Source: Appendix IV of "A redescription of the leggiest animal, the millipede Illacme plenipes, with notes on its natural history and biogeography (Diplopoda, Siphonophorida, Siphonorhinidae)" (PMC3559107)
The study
The authors redescribe a very rare, thread-like, eyeless burrowing millipede from San Benito County, California, using museum and newly collected specimens. They cover external anatomy, natural history, DNA barcodes and a predicted range map, and observed and filmed live animals before preservation.

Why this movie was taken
It documents the behaviour of a living animal. One adult female (specimen SPC000931, 170 segments, 662 legs), collected in November 2005, is filmed in a glass petri dish with a Nikon Coolpix 995 digital camera mounted on a Leica 12.5 stereomicroscope. No treatment, stain or fluorescent marker is used; the body is naturally light cream-coloured and is seen against a dark background. The head carries one pair of elbowed antennae. Single panel; magnification and brightness differ between the first and last frames. No clock or scale bar is shown and the frame interval is not stated; adult females are about 25 to 40 mm long and 0.5 to 0.6 mm wide.

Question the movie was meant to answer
How do the body and the antennae of the live animal move, if at all, in the dish?

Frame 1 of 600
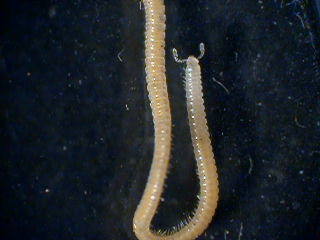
This adult female *Illacme plenipes* is an eyeless burrower whose thread-like trunk is a long chain of short, repeated rings, most bearing two pairs of legs. In millipedes generally, legs step in waves that pass along the body, adding many small pushes into a strong thrust. In thread-like relatives the rings also slide within one another, so longitudinal and oblique muscles that pull them together add a telescoping push through soil (PMC8677783, PMC10308430); unequal pull on the two sides would bend the trunk. Without eyes, the animal must rely largely on touch and chemical sense, and the antennae, which in millipedes carry sensory hairs and cones, probably sample the ground ahead of the head. The movie asks how the trunk and antennae move when she is out of soil, on smooth glass that offers the legs little grip and no burrow walls to press against.

At the start, the trunk is folded into a hairpin, with the head end lying alongside a more posterior stretch and the rear out of view. Many ring joints share this bend, showing how flexible the chain is, and fine legs fringe its inner side. Both antennae are held out from the head and bent at the elbow, a posture consistent with active probing. The foremost rings are paler and more translucent, perhaps because less gut content or fat body lies beneath the cuticle. One frame cannot show whether she is walking, turning or resting.

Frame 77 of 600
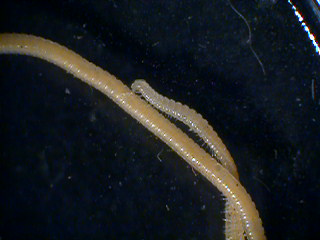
The female is walking and steering, which answers what the first frame left open: measured against debris on the glass, her head first runs straight ahead for about four body widths, then turns toward her own trunk. The trunk bends as she goes, so the hairpin closes and the anterior stretch now passes beneath a more posterior one. Leg thrust probably drives the advance while muscles between rings set its direction, although individual steps are not resolved.

The two antennae move separately. One straightens toward the neighbouring trunk while the other stays elbowed, both spread again, and then one reaches over her flank as the head turns. Now the head is flexed against that flank, this antenna still lies across it, and its partner has folded beside the head. So long an overlap fits tactile and chemical probing by an eyeless animal, and her body may serve as the only wall available, but contact seen from above is not proven and chance overlap while turning is also possible. The foremost rings remain pale throughout, so their translucency is probably intrinsic.

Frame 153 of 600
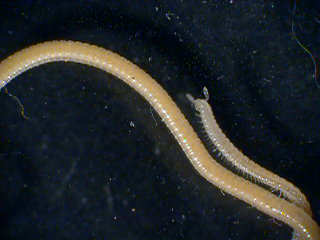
The female climbs over her own trunk, probes the open glass beyond it, then brings her head back to the side it came from. Her antennae lead this search. One lifts free while the other reaches across the flank, and once the head has crossed they spread to either side, each straightening and bending at the elbow separately. The crossing is gradual and the forebody stays extended for a while, but the return is abrupt. She now lies alongside the trunk again with both antennae out. Muscles between her rings probably raise and swing this slender front end; why she turned back is unclear, though finding no wall or grip is one possibility.

Her rear stretch meanwhile advances headward by about two body widths relative to debris on the glass, and its nearly straight course becomes an S-curve. The head ends with little net progress, so curvature elsewhere must absorb much of that advance. The climb weakens the earlier idea that she uses her flank simply as a wall.

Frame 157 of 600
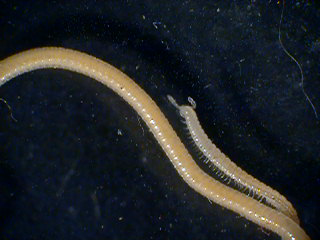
The female keeps probing with her antennae while her trunk hardly advances. The two antennae do different things at once. The one nearer her flank looks short at first, then lengthens until its tip comes within about half a body width of the neighbouring trunk, and finally swings back to point ahead. Meanwhile the other, first held upright, folds down beside the head and then begins to reopen. Separate muscles at each antennal base probably allow this, so the pair can sample the flank and the open space together. A gap stays visible between tip and flank, so this reach probably samples without touching, and some of the change in length may be tilting toward or away from the viewer.

Most of the shift of her body is shared by the debris, so the dish or camera moved. Against the debris, her head gains only about a tenth of a body width, near the limit of measurement, and the S-curve holds. She can therefore search with her antennae without swinging the forebody as she did in the climb.

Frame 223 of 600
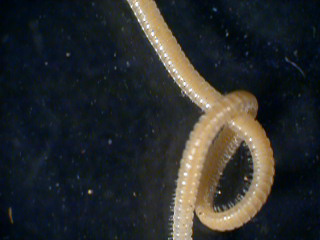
The female first walks on, then reverses her heading by arching over her own trunk, which leaves her in a tight loop. While both antennae sweep ahead and sideways, her head gains about two body widths along the flank relative to debris. One antenna then reaches over the flank and the head follows, blurring as it rises towards the lens. The slow advance gives way to a fast swing: the head draws back along the flank, crosses, and passes out of view on the far side with the forebody trailing behind.

Contact through the antenna may have cued the crossing, although the earlier reaches did not all lead to one. Unequal shortening of muscles on the two sides probably bends many rings slightly, so no single joint folds sharply. Meanwhile the rear trunk straightens its S-curve but shifts less than a body width, perhaps serving as an anchor. Unlike the earlier climb, this crossing has carried more than the slender front end: the thicker rings now lie across the trunk too.

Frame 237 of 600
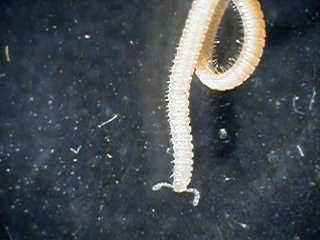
The female is walking out onto open glass and steering her forebody while the rest of her trunk stays in its loop. Her head comes back into view because the field shifts along with the debris. Measured against that debris, the head gains about one body width once visible and veers away from the loop, as the forebody swings over and its curve opens. Small muscle adjustments across many rings probably do this.

The antennae again lead. At first both curve forward in a nearly mirrored pose, then they spread, and now one reaches sideways while the other bends ahead at its elbow, so she samples open space without any flank in reach.

The loop creeps headward by less than half a body width without tightening. Legs fringe both sides of the forebody and probably supply thrust, but footfalls are not resolved. Brighter exposure now exaggerates the front rings' pallor, though they already looked paler before it changed.

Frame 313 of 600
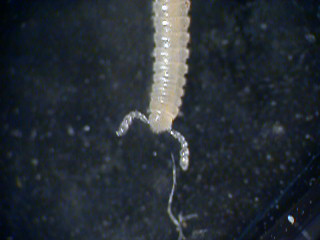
The female walks farther onto open glass, then nearly stops and scans with her head. Relative to debris, her forebody first gains about two body widths. A dark speck on her trunk keeps its distance from the head, so the rings travel together instead of stretching, which fits leg thrust. Behind, the loop narrows and its bend withdraws from the head by about a body width, still shifting as the forebody stalls.

Near a loose fibre, the head swings past its tip and back, by up to a body width, with little advance. Small alternating contractions on the two sides of the front rings probably steer this. The antennae change from mirrored curves to a split pose, one elbowed outward and the other pointing ahead beside the fibre. Contact is not resolved, so the fibre may or may not have prompted the pause.

With exposure lowered, the front rings remain more translucent than the opaque trunk behind, supporting a real tissue difference. Higher magnification, not growth or swelling, makes them look larger.

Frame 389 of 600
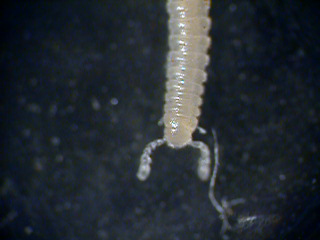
The female searches around the fibre with a side-to-side swing of her forebody, then walks past its tip. She first edges toward the tip and bends across it, so that it lies between her antennae. She then swings quickly by about one and a half body widths to the opposite side, drawing her head back by over half a body width before advancing past the tip. The bend spreads over many front rings, so contraction along one flank probably pulls their joints together while the opposite flank lengthens. Antennal contact could have triggered the withdrawal, but touch is not resolved, and a routine search sweep would look similar.

Both antennae curl during the swing. The fibre-side one then extends first, and both now arch forward in a near-mirrored pose, one beside the fibre. A small front leg also reaches beyond the flank on that side, perhaps seeking a foothold. The front rings' translucency is clearest in their side lobes, which probably contain less tissue than the opaque core; this refines the earlier account of a uniformly pale front end.

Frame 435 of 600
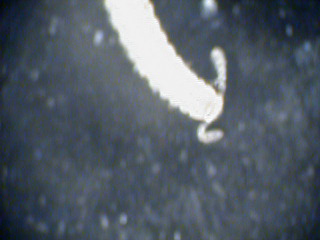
The female backs away from the fibre, then bends her front end toward its side. Relative to the fibre, her head first gains about a third of a body width and swings aside slightly, then withdraws: slowly at first, then by more than two body widths in one rapid phase. Legs stepping backward, rings sliding together or bending farther back could all do this; the hidden trunk leaves it open.

The fibre-side antenna folds back just before the withdrawal begins, while its partner reaches forward. During the fast retreat they swap: the first extends sideways and the second curls tightly. Contact may have started the withdrawal, but the fast phase comes later, with both antennae clear of the fibre, so a single touch reflex fits poorly. The retreat also starts before the view brightens, so brightening did not trigger it.

The forebody now curves over many rings, probably through stronger contraction on the inner flank. There one antenna points backward while the other stays elbowed ahead, widening the area sampled. Overexposure hides ring translucency. Although the fibre has left the view, other debris shows that her head ends nearly four body widths behind its farthest advance.

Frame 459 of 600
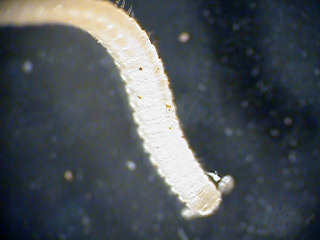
The female keeps backing away from the area she searched, and far enough to narrow the explanations left open before. Relative to debris, her head withdraws about five to six body widths, fastest early on and slower later, passing across a bright grain on the way. Ring spacing shows no obvious crowding, so telescoping alone cannot account for this distance. The whole forebody is being carried backward, probably by reversed leg stepping, by bending farther back, or both. Footfalls are not resolved.

Her front rings first bend almost to a right angle toward the inner side, then this curve opens as she retreats. A strong opposite bend farther back is now in view, giving an S-shape, with fine legs fringing its outer side. That bend may take up some of the withdrawn length.

Both antennae fold from their wide spread and stay close to the head, unlike the extended pose of forward searching. Folding could protect them in reverse, though downward tilt would also shorten them.

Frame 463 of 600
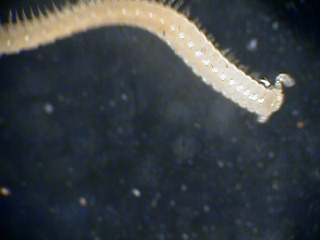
The female interrupts her straight retreat with a sudden sideways swing of the forebody. Her head is still at first, then sweeps about two body widths so fast that the rings smear while the debris stays sharp, so she moved rather than the dish. Slower motion brings the total to about four body widths relative to debris. The head travels farthest and the more posterior bend about half as far, so the forebody pivots like a beam. The bend opens and spreads over more rings, as expected if muscles along its outer flank shorten and those along the inner flank lengthen. A dark speck keeps its distance from the head once a zoom-out of about 15% is allowed for, again arguing against telescoping.

The antenna on the leading side unfolds at the elbow while its partner stays tucked, perhaps marking a return from retreat to searching. What cued the swing is unclear. With glare reduced, the front rings again look paler than the trunk.

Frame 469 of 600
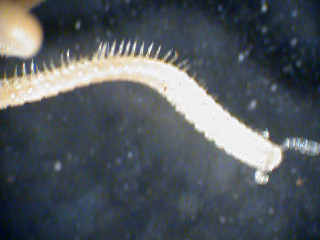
The female has stopped swinging and holds her forebody almost still while one antenna takes over the search. Relative to debris, her head stays put within measurement error, so the dish or camera accounts for nearly all of the apparent shift. Steady muscle tone along both flanks probably holds the curve behind it. The legs fringing its outer side show no clear travelling wave, as expected of a standing animal, though individual steps could be missed.

A rounded bend of her rear trunk now re-enters view beside the forebody. Relative to debris it lies roughly eight to ten body widths from where the loop was last seen before the retreat, about as far as the head backed away. If it is the same loop, the rear trunk moved too, so the retreat was more than folding the forebody toward a fixed base; a pull from behind may have helped, but that part happened out of view.

The antenna on the leg-fringed side, which was already unfolding, straightens at the elbow until it points away from the head at nearly full reach. Its partner stays short beside the head, its tip becoming rounder, probably by tilting toward the viewer. This supports a return from retreat to searching. The extension began before the sudden brightening, which therefore did not trigger it; the overexposure now hides the front rings' translucency.

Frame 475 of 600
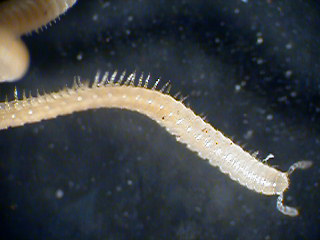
The female resumes two-sided searching while her forebody stays nearly parked. The tucked antenna first loosens its curl, then quickly unfolds at the elbow and points ahead. Its extended partner next swings outward and appears shorter, probably by bending or tilting, so the pair now samples both flanks. This strengthens the reading that she has returned from retreat to searching.

Relative to debris, a dark speck on her trunk stays put while the head gains roughly a third of a body width. The front rings probably straighten slightly or lower toward the glass. The far bend keeps withdrawing by about half a body width, so her trunk regions move partly independently.

Legs behind the curve now change posture in turn, some rising as others fold, though the adjoining trunk barely advances. They may be treading without grip or readjusting footholds; this qualifies the earlier impression of simply standing legs, but a sustained wave is not established. Lower exposure again reveals the front rings' translucent side lobes.

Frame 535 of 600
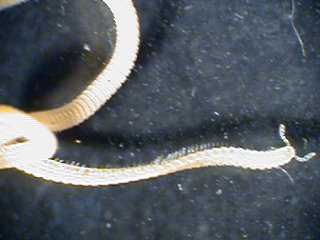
The female works her front end forward and steers with alternating bends while the loop behind draws back. Allowing for the zoom-out, her head gains roughly four body widths on the trunk loop, but walking explains only part of this. Relative to debris, a marked front ring moves forward about one and a half body widths, which fits leg thrust. The loop recedes about two body widths, steadily from the start of the interval, and straightening of the forebody adds some reach. More of her forebody is therefore exposed, so she pays rings out of the loop instead of just unbending.

Legs along one flank lean in repeated clusters, as expected if neighbours step slightly out of phase, but one splayed group keeps its place on the rings during the early straightening, so a travelling wave is still not shown.

Her front end swings more than three body widths toward the leg-fringed flank, bends back, then swings that way again by about one body width. This last swing comes with almost no advance, so she has paused to scan. Muscles on the two flanks probably shorten in turn, leaving the forebody in a gentle S.

Through these swings, one antenna mostly reaches sideways while its partner stays elbowed, continuing two-sided sampling. A thin fibre now lies beside her head, but contact is unresolved.

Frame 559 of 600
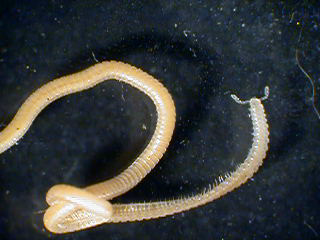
The female turns off her forward course: her forebody bends through about a right angle, away from the fibre that lay beside her head and back toward her own trunk. Allowing for a zoom-out of nearly 20%, her head sweeps about seven body widths relative to debris, fairly steadily, blurring late in the turn. The front rings flex first and the curve then spreads backward, turning the S into one smooth arc. Muscles along the leg-fringed inner flank are probably shortening in succession, ring by ring.

The exposed forebody lengthens by only about a body width, so bending accounts for most of the head's displacement. The rear trunk keeps its wide arc, and the compact loop, where she crosses over herself, hardly shifts and may anchor the swing.

Her antennae change from one sideways and one ahead to a spread, nearly mirrored pose, so both flanks are sampled during the turn. As exposure falls, the pale front rings again grade into the opaque trunk.

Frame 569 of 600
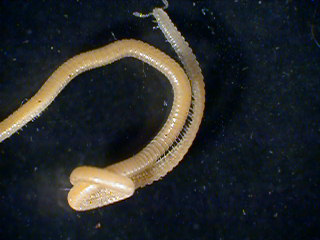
The female completes her turn by folding the forebody alongside her own rear trunk. Relative to debris, her head first sweeps about two to three body widths, nearly pauses, then covers roughly six more in one fast swing before parking again. The exposed forebody keeps almost the same length and the loop stays fixed, so she bends rather than walks. The bend has moved backward: the front rings straighten early, then rings just ahead of the loop flex strongly. Muscles along the leg-fringed inner flank of those rings probably shorten, swinging the stiffened front end as a lever.

Her forebody now follows the rear trunk's curve, with legs spanning the narrow gap. They may be touching that flank, reviving the idea of her body as a wall, but contact is unresolved and her head extends past it. Her antennae keep their spread through the swing and now probe open glass, one sideways, one ahead, so the pause is probably for searching.

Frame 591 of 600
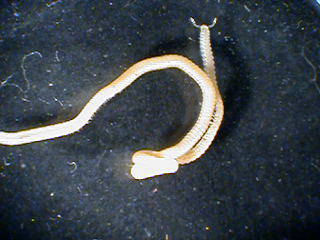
The female stays folded beside her rear trunk and searches the open glass, now by straightening her front end rather than swinging it. Allowing for a zoom-out of nearly 30%, her head moves only about one to two body widths relative to the loop and debris, mostly early, then nearly parks. The exposed forebody keeps almost the same length while its curve opens, so the muscles that shortened along its inner flank have probably relaxed as the opposite side pulled, with little forward walking needed.

Her antennae change from one sideways and one ahead to a mirrored pair, elbowed forward, covering both sides of her new heading. The leg-spanned gap narrows slightly and the forebody lies against or partly under her rear flank. That may brace it, but contact and force are unresolved.

The loop stays fixed against debris, while the wide rear arc shifts by less than about a body width. Overexposure now masks ring translucency.

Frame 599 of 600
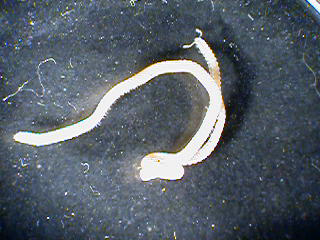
The female bends her front end back toward her own rear trunk, partly undoing the straightening seen before. Allowing for a zoom-out of about 5%, her head moves roughly one body width sideways relative to debris, in a gradual sweep. The exposed front stretch does not lengthen, so steering, not forward walking, explains the move. Muscles along the flank facing her rear trunk probably shorten again across many front rings.

Her antennae give up their mirrored pose as the head turns: the one on the leading side straightens sideways, while its partner stays curled ahead. This fits renewed sampling of the new direction.

The loop and rear arc hold their places against debris, so they may anchor the front end. Her blunt rear end, now in view only because the field moved, barely shifts. At the end of the movie, then, she is searching with antennae and front rings while most of her trunk rests. Overexposure hides footfalls and any leg contact in the gap.

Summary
This eyeless burrower couples legs that probably supply thrust with muscles between many short rings that bend the trunk; relatives also telescope their rings when burrowing (PMC8677783), which the front rings do not visibly do here. Her antennae sample ahead and to the sides. She walked and turned toward her own trunk (frames 1–77), climbed over it and returned (77–153), then probed while nearly still (157). She next arched over herself into a loop (by 223) and walked onto open glass (237–313). Near a fibre she scanned, passed its tip (389), then backed away by about ten body widths (390–459). A fast swing ended the retreat (463). She parked while her antennae unfolded one after the other (469–475), then extended her forebody again, partly by walking and partly as the loop behind drew back (535). Finally she folded back beside her rear trunk (559–569) and made small front-end bends while the loop stayed put (591–599). Bending spread over many rings, and front and rear often moved independently. Muscle actions are inferred from shape, and sensing from antennal posture. Without a frame interval, speeds are unknown.

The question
The movie answers this clearly for visible movement, but only partly for mechanism. Her body walks forward (77, 313, partly 535), backs away (390–459), swings sideways (463, 569), climbs over itself (153, 223) and forms a loop. Her antennae extend, fold at the elbow and sweep, often independently (157, 469–475), as described for other thread-like millipedes searching for openings (PMC8677783), and sometimes take near-mirrored poses (237, 389, 591). They move even while the forebody is nearly parked (469–475), so trunk movement does not simply carry them. Footfalls, antennal contact and the cues for turning are not resolved. One female on smooth glass under bright light cannot show how the species normally moves in soil.

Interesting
1. Antennal posture may depend on the stage of a retreat. Both antennae folded close to the head in the later part of the long retreat (after 436), then reopened one by one around its end (463–475). In the earlier part (415–436) one antenna stayed extended while she was already moving back, so travel direction alone does not set the posture. Folding could protect them or mark a switch from retreat to search. Confidence is low: there was one long retreat, and tilt also shortens them. Evoke repeated retreats by gentle touch and film from two angles.

2. The front end may work as a semi-independent searching unit, with the rear loop as an anchor at times. The forebody swung widely while the loop hardly shifted (559–599). Yet a trunk loop, probably the same one, lay some eight to ten body widths from its earlier place after the long retreat (by 469), and it drew back further while the forebody extended (469–535). Confidence is high for the movement, low for anchoring. Track rings and measure ground forces, comparing glass with rough surfaces and narrow channels.

3. The front rings looked more translucent than the trunk, clearest in their side lobes (1, 313, 389). In another film of the same female (Appendix I) the last rings before the blunt rear end look similarly pale, so both ends may hold less gut content, fat or gland tissue. Confidence is moderate for the difference, low for its cause. Use fixed lighting, then micro-CT or histology on several animals.

